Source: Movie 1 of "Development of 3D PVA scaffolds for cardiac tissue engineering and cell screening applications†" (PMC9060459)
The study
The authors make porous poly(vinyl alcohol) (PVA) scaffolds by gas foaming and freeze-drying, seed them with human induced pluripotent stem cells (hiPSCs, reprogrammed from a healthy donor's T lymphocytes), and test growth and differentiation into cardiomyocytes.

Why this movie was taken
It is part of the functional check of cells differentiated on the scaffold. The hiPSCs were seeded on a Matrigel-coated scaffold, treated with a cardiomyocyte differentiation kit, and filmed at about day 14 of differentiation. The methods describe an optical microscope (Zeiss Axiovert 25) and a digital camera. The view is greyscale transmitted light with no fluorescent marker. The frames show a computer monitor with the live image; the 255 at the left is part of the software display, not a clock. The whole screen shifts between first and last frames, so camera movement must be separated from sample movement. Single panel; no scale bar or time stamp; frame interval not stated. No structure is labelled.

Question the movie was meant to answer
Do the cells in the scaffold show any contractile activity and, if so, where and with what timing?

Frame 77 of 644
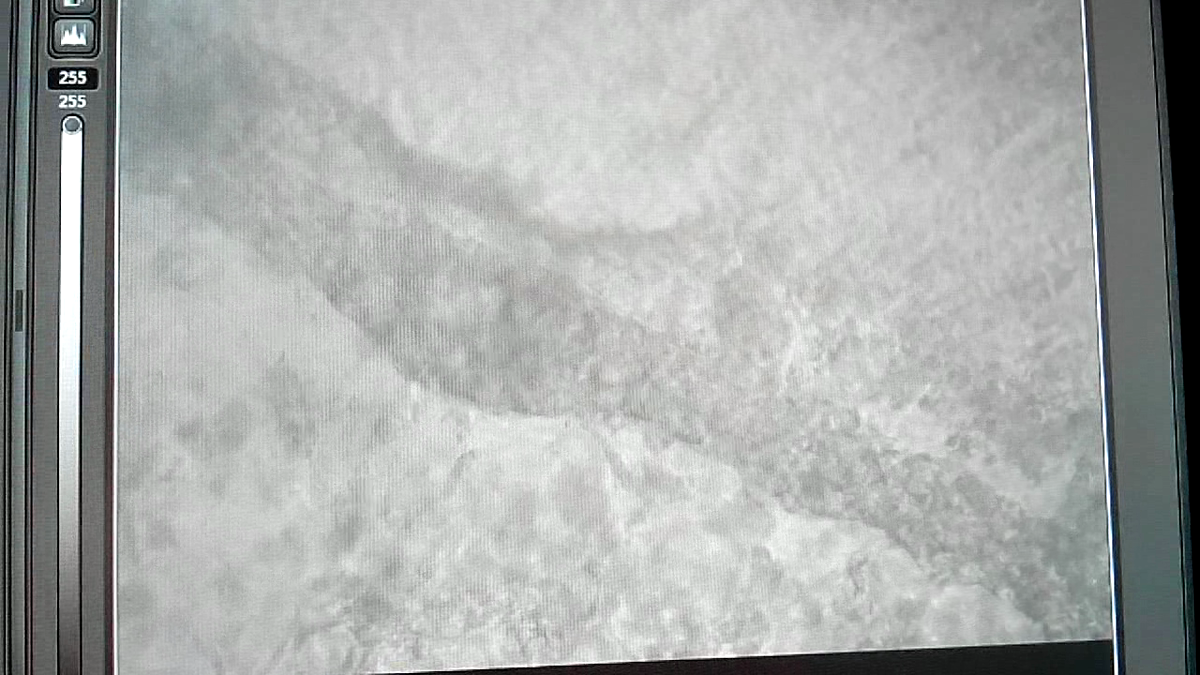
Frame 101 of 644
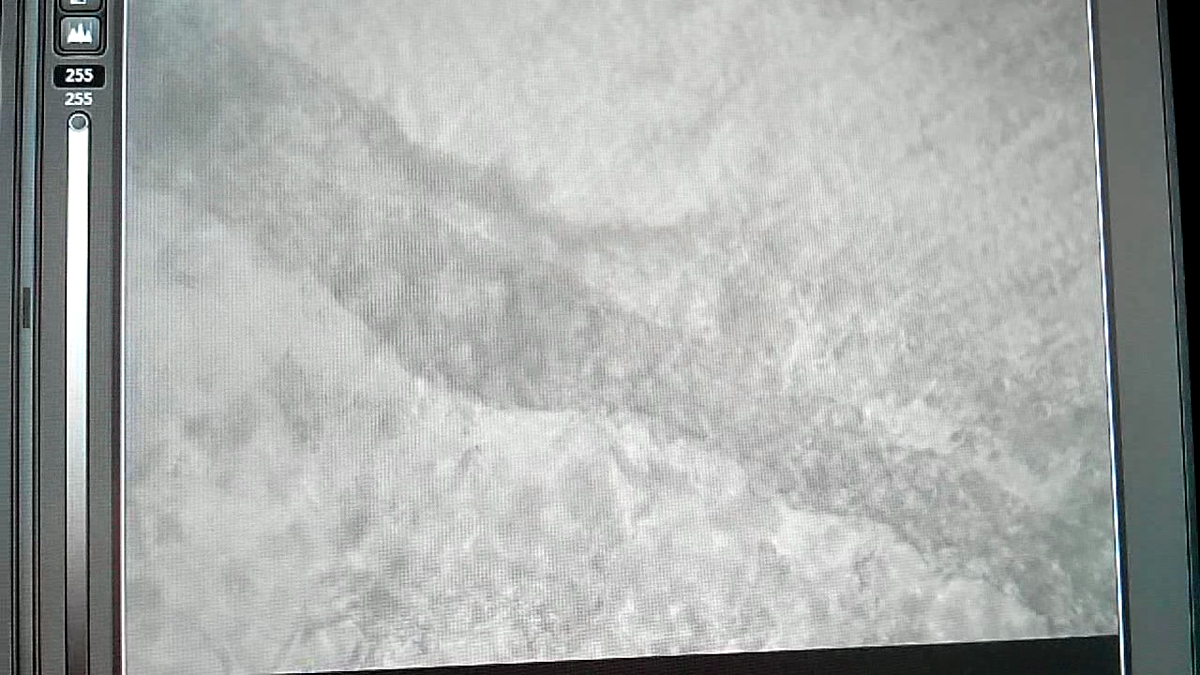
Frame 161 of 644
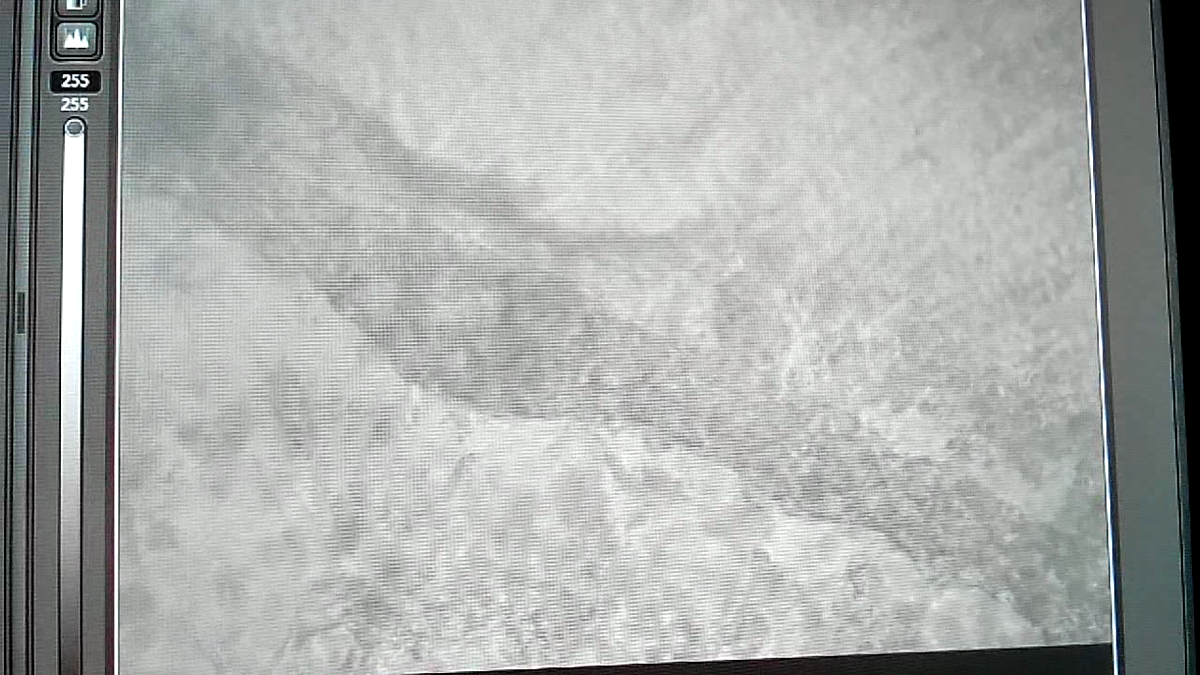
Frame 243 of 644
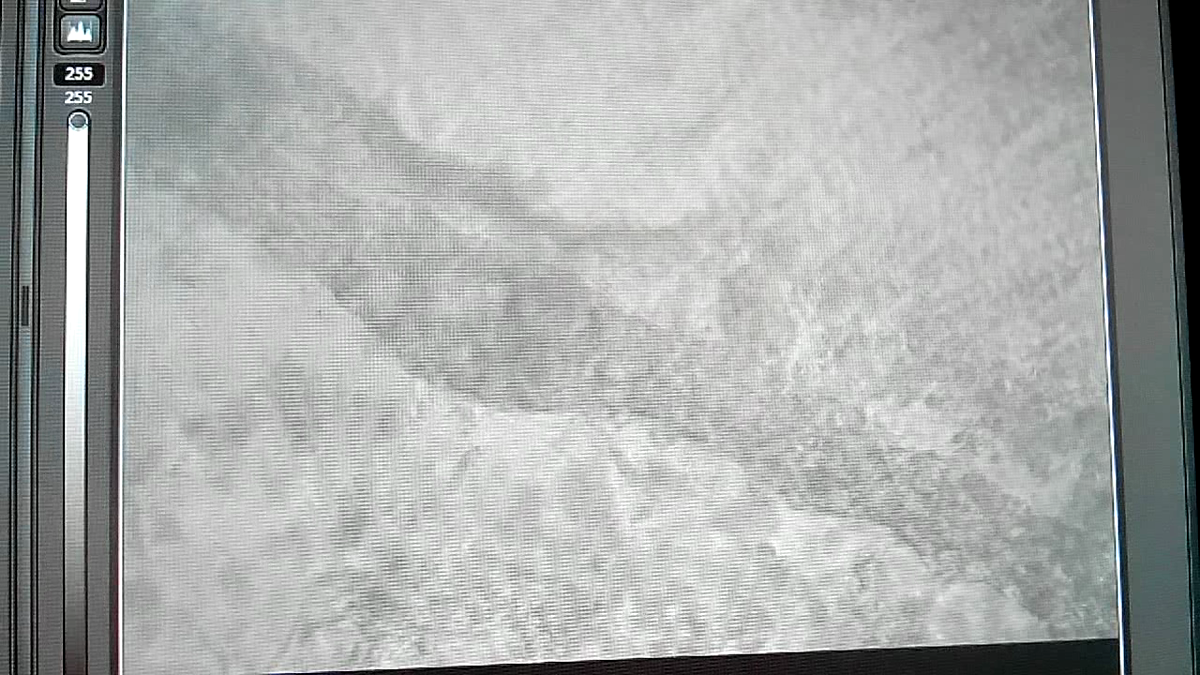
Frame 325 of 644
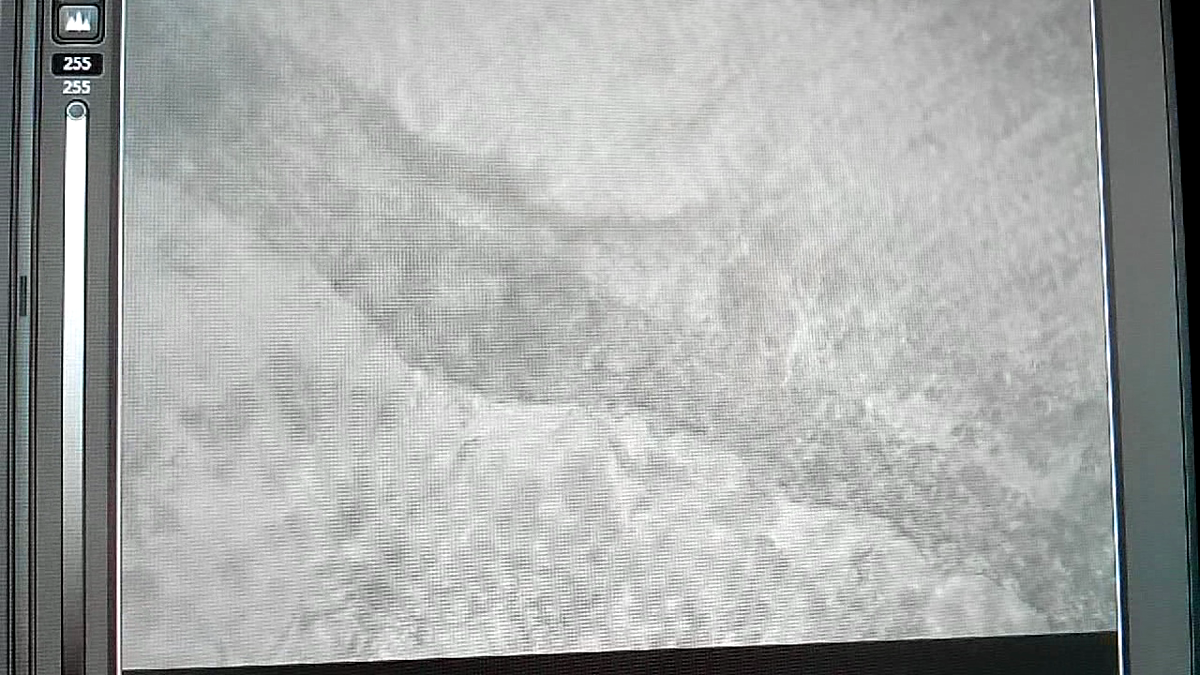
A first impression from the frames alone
One segment shortens while the tissue in series beyond it is stretched. My notes measured shortening of up to about 1% on the upper side of the most mobile part in each pull, and stretch of similar size toward the far end. A uniform muscle strip would not do this. The inference is that strong cells are in series with weak, late or passive material, so part of each beat is spent lengthening a neighbour instead of loading the scaffold. Cyclic stretch is known to influence cardiomyocyte growth and alignment, so the stretched zone may mature differently. The strain is close to the measurement limit, and tilt or out-of-plane motion could mimic it.

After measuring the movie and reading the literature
Beating heart tissue shortens here, stretches next door
In the one filmed strip of lab-grown human heart tissue, all eight recorded beats shortened one part by about 0.8% while the part next to it lengthened by about 1%, so some of each beat appears to deform neighbouring tissue; why the two parts differ is untested.

The tests that would settle the cause cannot be run: there is no second movie, depth information, force, or staining of this field. What follows concerns one band in one movie, over eight beats.

The first reader saw one segment of the beating band shorten while the segment beyond it stretched, but feared the effect was near the measurement limit. It is not. I removed camera shake using only the monitor's frame and sliders, then tracked the tissue. In each pull the visible band slides up-left while the upper-right background stays nearly still. The slide is uneven: about 1.5 half-resolution pixels in the upper-left part, 2.1 at the most mobile spot and 1.0 beyond it. The segment before the peak shortens by 0.79% and the next lengthens by 1.05%, against resting noise near 0.1%. Both signs appear in eight of eight beats under two camera references, two window sizes and three strip widths. A smoother estimate gives less, 0.44% and 0.70%, so the sign is firmer than the size. An artificial slide of the band without strain produced no false strain.

The interpretation is only partly supported. The local segment is not the only puller: the upper-left band already travels 1.5 of the 2.1 pixels, so contraction beyond the frame probably contributes (inference). The two segments move together, which speaks against a late-firing neighbour, although the live image refreshes only about every eight frames. Width change does not decide between passive stretch and crosswise contraction. In the core of the stretched segment, narrowing is 0.35% in six of eight beats, as in a pulled passive strip; in wider strips it reaches 1.31% in eight of eight. Uneven anchoring to the scaffold would also do, without any difference in cell strength. A slight tilt of an inclined surface cannot be excluded from one focal plane.

So unequal deformation is seen; strong cells in series with weak or passive ones is a reasonable, untested reading. Effects on maturation are untested too.

The source paper reports only synchronous contractions at 40-50 per minute, and none of the figures opened shows this field. Its troponin images come from cells removed from the scaffold. The nearest known result is extension at the centre of a beating hiPSC microbundle (PMC10965069); a wounded zone stretched at each beat (PMC11888419) and sarcomere tug-of-war (PMC13574337) are related. What remains new is the instance on a porous scaffold, not the kind of behaviour.

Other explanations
1. The stretched segment actively contracts across the band (about 12%). For: narrowing of -0.89% and -1.31% at the two wider strips, 8/8 beats each; narrowing exceeds lengthening in 2/8 and 8/8; motion converges from a side branch. Against: at the narrowest strip narrowing is -0.35%, in 6/8 beats, and exceeds lengthening in 0/8. Constrained passive tissue also fits the wider values.
2. Tilt or out-of-plane movement seen in projection (about 15%). For: a surface already inclined about 20 degrees needs under 2 degrees of rotation for a 1% apparent change (inference). Against: fine texture contrast barely changes, 5.03 to 5.00 in the stretched segment and 4.52 to 4.32 in the shortening one; this is weak evidence. Not excluded.
3. Late-activated neighbours (under 10%). Stretch rises and falls with the shortening, with no later shortening; delays below about 8 frames are invisible.
4. Tracking, camera, edge-leakage or moire artefact (under 3%). Counted against by resting nulls, background, gain test, strain-free slide and two references.
5. Uniformly active strip with uneven side anchoring (included within the 85% heterogeneity). For: strong shear along the lower margin near the peak and in the upper-right branch. Differences in cell strength are then not required; not separable here.

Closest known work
Nearest: PMC10965069 (opened), MicroBundleCompute. Its Fig. 7 shows positive strain at the centre of a beating hiPSC microbundle, read as a forming neck. Same: uninjured hiPSC cardiac tissue, one region lengthening during the beat. Differs: pillar-anchored bundle, no porous scaffold.
PMC11888419 (opened), Heart Scar-In-A-Dish: a cryowounded zone is stretched each beat while remote zones shorten. Same: series shortening and stretch. Differs: injury, neonatal rat cells.
PMC13574337 (opened): single sarcomeres lengthen while others shorten in hiPSC cardiomyocytes, a tug-of-war. Differs in scale; there largely stochastic, here the same place in 8/8 beats.
PMC13492994 (opened): 670 microbundles, with lateral and anisotropic stretching among deformation components.
Left as new: only the instance, in tissue grown freely on a PVA scaffold.

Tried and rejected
- My own earlier claim that the stretched segment narrows at least as much as it lengthens: withdrawn, because it depends on strip width.
- First camera fit included tissue and absorbed part of each beat (beat-locked quadratic terms up to 1 px), making the background appear to move; replaced by a screen-only fit.
- First beat detection failed and gave empty averages; redone in a check.
- Edge leakage: a strain-free slide gave no false strain.
- Late-activating neighbour: no lag found above the refresh limit.
- Far-end shortening: 8/8 with one reference, 5/8 with the other; not claimed.
- Beat rate: about 85 frames per beat matches 40-50 per minute only near 60 frames per second; frame rate unknown, so no rate is claimed.

